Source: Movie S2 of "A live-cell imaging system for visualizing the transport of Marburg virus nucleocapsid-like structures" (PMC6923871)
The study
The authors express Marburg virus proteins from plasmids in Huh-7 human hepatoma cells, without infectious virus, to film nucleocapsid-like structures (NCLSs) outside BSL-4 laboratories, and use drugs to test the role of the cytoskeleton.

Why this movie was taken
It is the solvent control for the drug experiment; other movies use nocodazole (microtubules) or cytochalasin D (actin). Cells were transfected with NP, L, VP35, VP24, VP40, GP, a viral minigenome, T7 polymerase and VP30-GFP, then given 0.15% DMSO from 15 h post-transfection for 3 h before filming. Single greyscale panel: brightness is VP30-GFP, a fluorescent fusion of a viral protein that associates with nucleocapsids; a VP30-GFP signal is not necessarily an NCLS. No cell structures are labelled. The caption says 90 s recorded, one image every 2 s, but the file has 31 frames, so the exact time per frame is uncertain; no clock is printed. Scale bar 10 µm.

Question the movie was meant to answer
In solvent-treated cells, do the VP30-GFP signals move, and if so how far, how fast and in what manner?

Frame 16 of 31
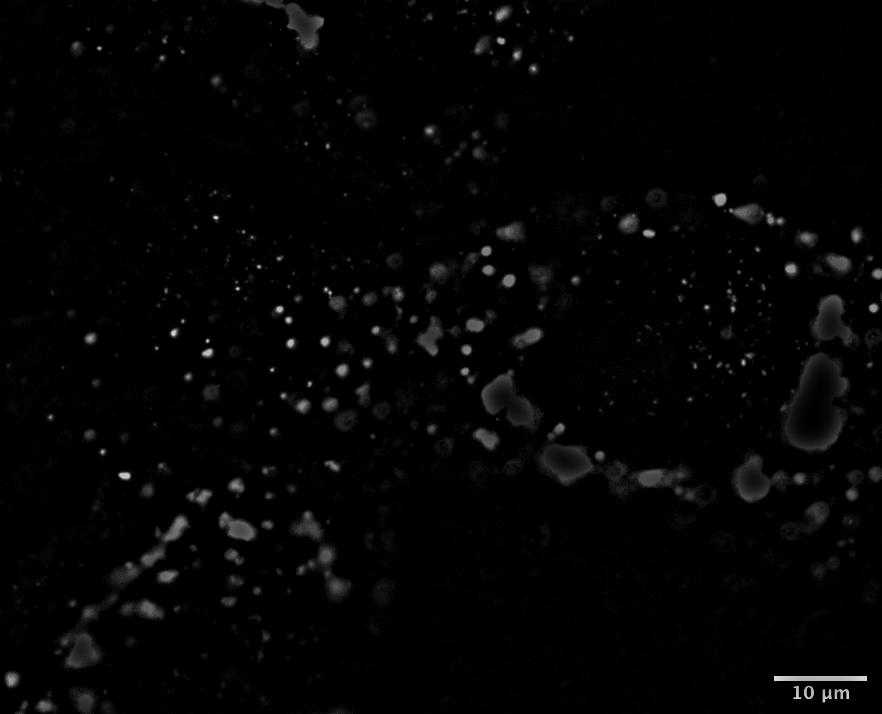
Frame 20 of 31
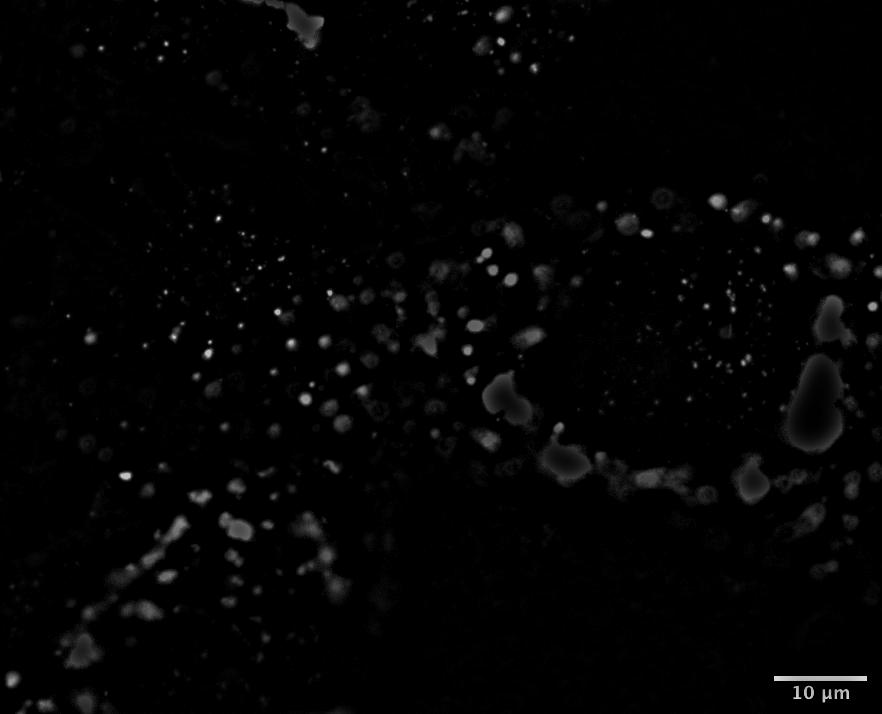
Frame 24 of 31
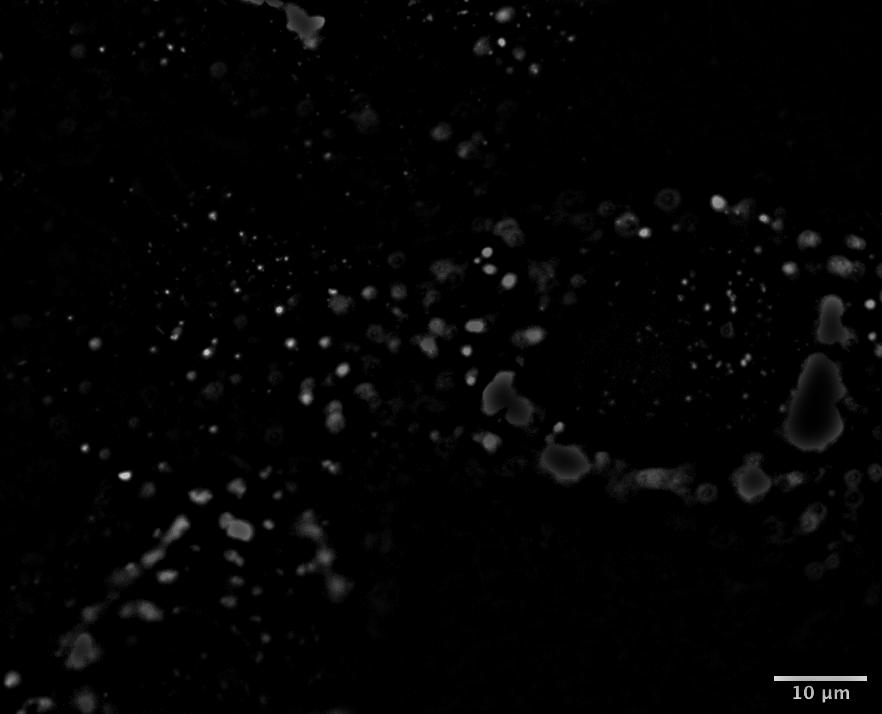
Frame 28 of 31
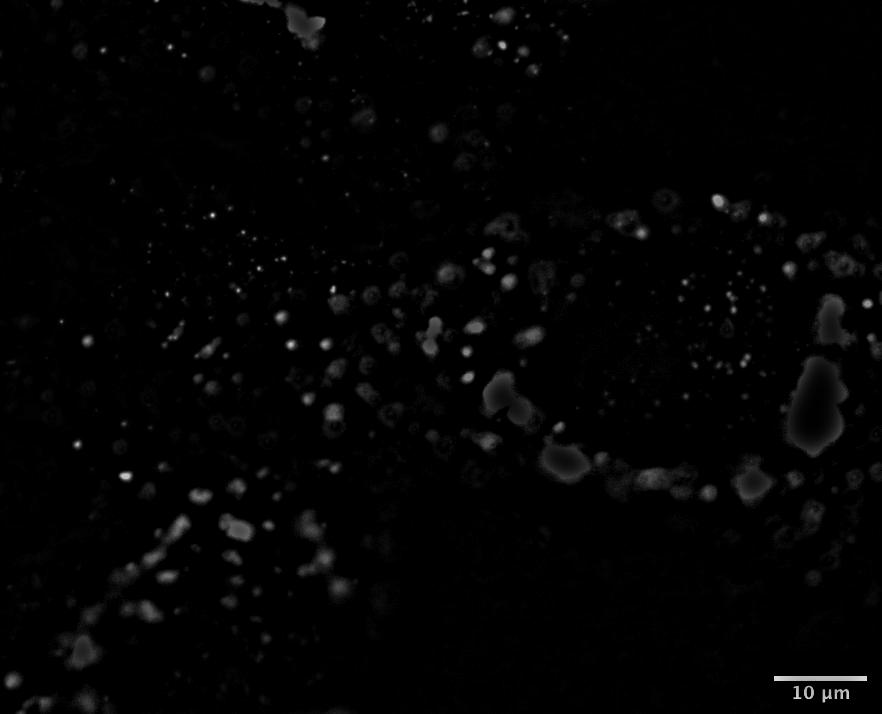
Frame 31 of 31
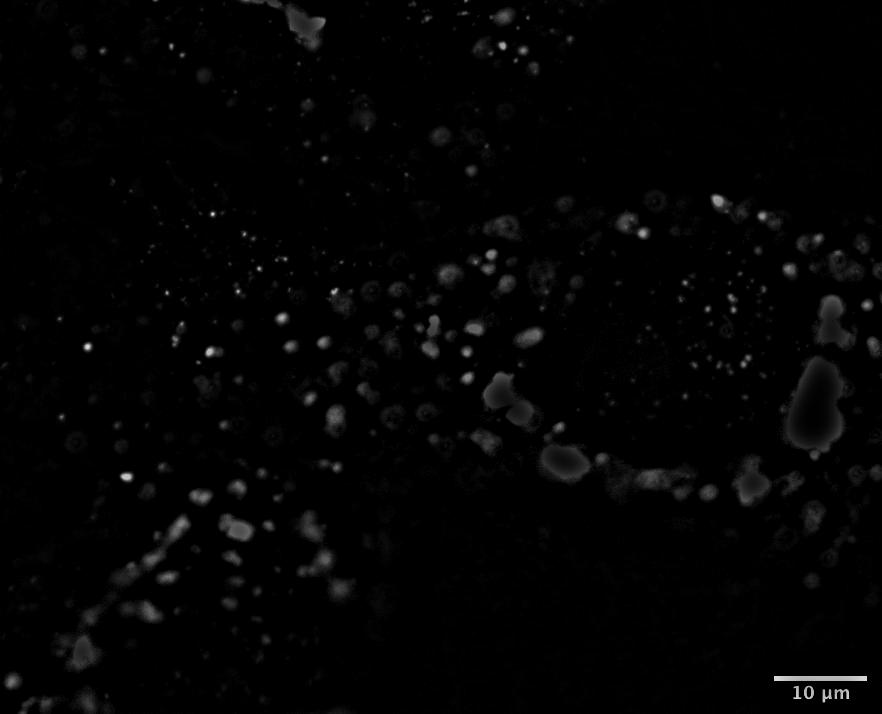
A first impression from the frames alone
A small rounded body buds from, or slides out beside, the largest mass. Seen: a bulge appears at the lower end, narrows, and by frame 31 a separate rounded body lies beside the mass with another small lobe at the surface. Inference: this is the movie's best candidate for material leaving an inclusion, which would link inclusions to mobile structures. The same images could come from a particle moving out from above or below the mass, and the movie ends before the body travels.

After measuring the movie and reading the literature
A small body appears beside a viral inclusion
Once, in the last five frames of one movie, a round VP30-GFP body about one micrometre wide comes into view at the edge of the largest viral protein mass, but the movie cannot show whether it pinched off the mass or was a neighbour coming into view or focus.

Filovirus nucleoproteins gather in inclusions beside the nucleus, where nucleocapsids form before travelling along actin to the cell surface. The first reader thought the end of this control movie might catch material leaving an inclusion. The tests that would decide this (depth series, photoactivation, intensity balance, longer filming) cannot be run on this file. What follows is one event, at one mass, in one of four movies.

The picture is as described, with small corrections. A dim hump appears at the lower end of the largest mass in frame 27, one frame earlier than stated. It becomes a wedge, narrows, and in frame 31 is a round body about 0.95 um across with a second lobe beside it. The edge moves outward 9 px over five frames, against a typical step of 0.5 px and drift of at most 0.2 px per step. It is real. Separation is seen in one frame only, and the body is still joined to the lobe at lower thresholds.

Its origin is undecided. The body mostly brightens in place: signal at its final site rises from 16 to 66 over frames 27-31 while its peak shifts about 0.25 um after drift over frames 28-31. The same spot lit up once before, in frames 12-14, and two similar bodies vanished from this rim early on. Neighbouring spots turn into out-of-focus rings. I favour a neighbouring body coming into profile or focus (about 50%), over pinching-off (28%) or a reshaping lobed mass (20%).

Several results count against my reading. The edge moves outward as a bud would. Overall sharpness was flat, so only the body could have changed depth. No ring was resolved at the site beforehand. No bright body lay over the mass, where a pasted copy was visible, although simulated clipping would hide one. The displayed mass is nearly black inside, which I infer is processing, so intensity cannot be balanced.

No clear repeat was seen by eye in parts of Movies S1 and S3 (0 of 2); S4 has no large mass. An automated count missed the target event and was discarded.

The paper says nucleocapsids come from inclusions but neither reports nor plots this event; Fig. 3b is a time projection that cannot show it. Ejection of single nucleocapsids from inclusions, seen with this same label in infected cells, is already reviewed, and rabies inclusions have been filmed ejecting particles. This body is far wider than one 50 nm nucleocapsid. One ambiguous event of a known kind deserves a low score.

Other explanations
1) True pinching-off of material from the mass (about 28%). For: continuous sequence hump, wedge, narrower base, near-separate body; outward rim movement of 9 px; no body seen over the mass beforehand; ejection of nucleocapsids from inclusions is known. Against: 1 event, 1 separated frame, no onward travel, still joined to a lobe at low threshold; no repeat seen by eye in 2 other movies (limited sampling). The about 0.95 um round body is far wider than one 50 nm x 900 nm nucleocapsid (size), so it would be a small inclusion or cluster. Intensity conservation cannot be tested, because the displayed interior is near zero (1.67 at the core), which I infer is processing.
2) A lobed mass that changes shape or turns, bringing attached lobes into profile (about 20%). For: a second lobe appears in frame 31, bumps at about (820,447) exist in frames 24-26, and the outline changes throughout. Against: the low valley (16-20) above the body in frame 31.
3) Noise, drift, compression or a spliced frame (under 2%). Against: the rim moves 9 px over five consecutive frames with drift at most 0.2 px per step. Processing may deepen the dark gap, but it would not create the body.

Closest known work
NEAREST: PMC9333320 (opened by passages), a review stating that with VP30-GFP in EBOV- or MARV-infected cells 'the ejection of single NCs from IBs could be observed'. Same label and same idea; differs in being infected cells and single nucleocapsids. Left as new, only if pinching-off were proven: plasmid-expressing cells and a slow round body of about 0.95 um. That is 1 unproven event.
PMC4199773 (opened by passages): MARV nucleocapsids migrate from inclusions to the plasma membrane at about 200 nm/s, and egress from inclusions is inhibited in an NP PSAP mutant. Same process; different scale and system.
PMC5498545 (opened by passages): rabies Negri bodies filmed ejecting punctate RNPs, with no ejection from N-P-only inclusions. Same visual kind; different virus, and microtubule transport.
PMC10288931 (opened by passages): EBOV inclusions are liquid organelles and small ones fuse. Offers fusion as the reverse process.
PMC12607913 (opened by passages) and PMC12886712 (opened by passages): MARV NCLS assembly and transport, and IQGAP; the passages returned contained no budding of a large body.
PMC6923871 is the source.

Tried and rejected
Area/opening-based bump detection on the whole mass: a check crashed and a check was unstable because the displayed interior is near zero; only its bump areas for frames 29-31 (15, 32, 52 px) agree with the event. Photometry of mass plus bud: not used as evidence, since the mass's displayed brightness is not its real brightness. Pasted-body visibility test: came out against my favoured reading for a body in the plane, but weakened by the clipping simulation. That simulation does not match the movie's rim brightness well either, so clipping is only a possibility. Whole-field refocusing: rejected, sharpness flat over frames 25-31. Automated count of bodies appearing or vanishing beside large masses in all four movies: missed the target event in the main movie, so its counts are discarded. The first noise table was cut off and rerun.

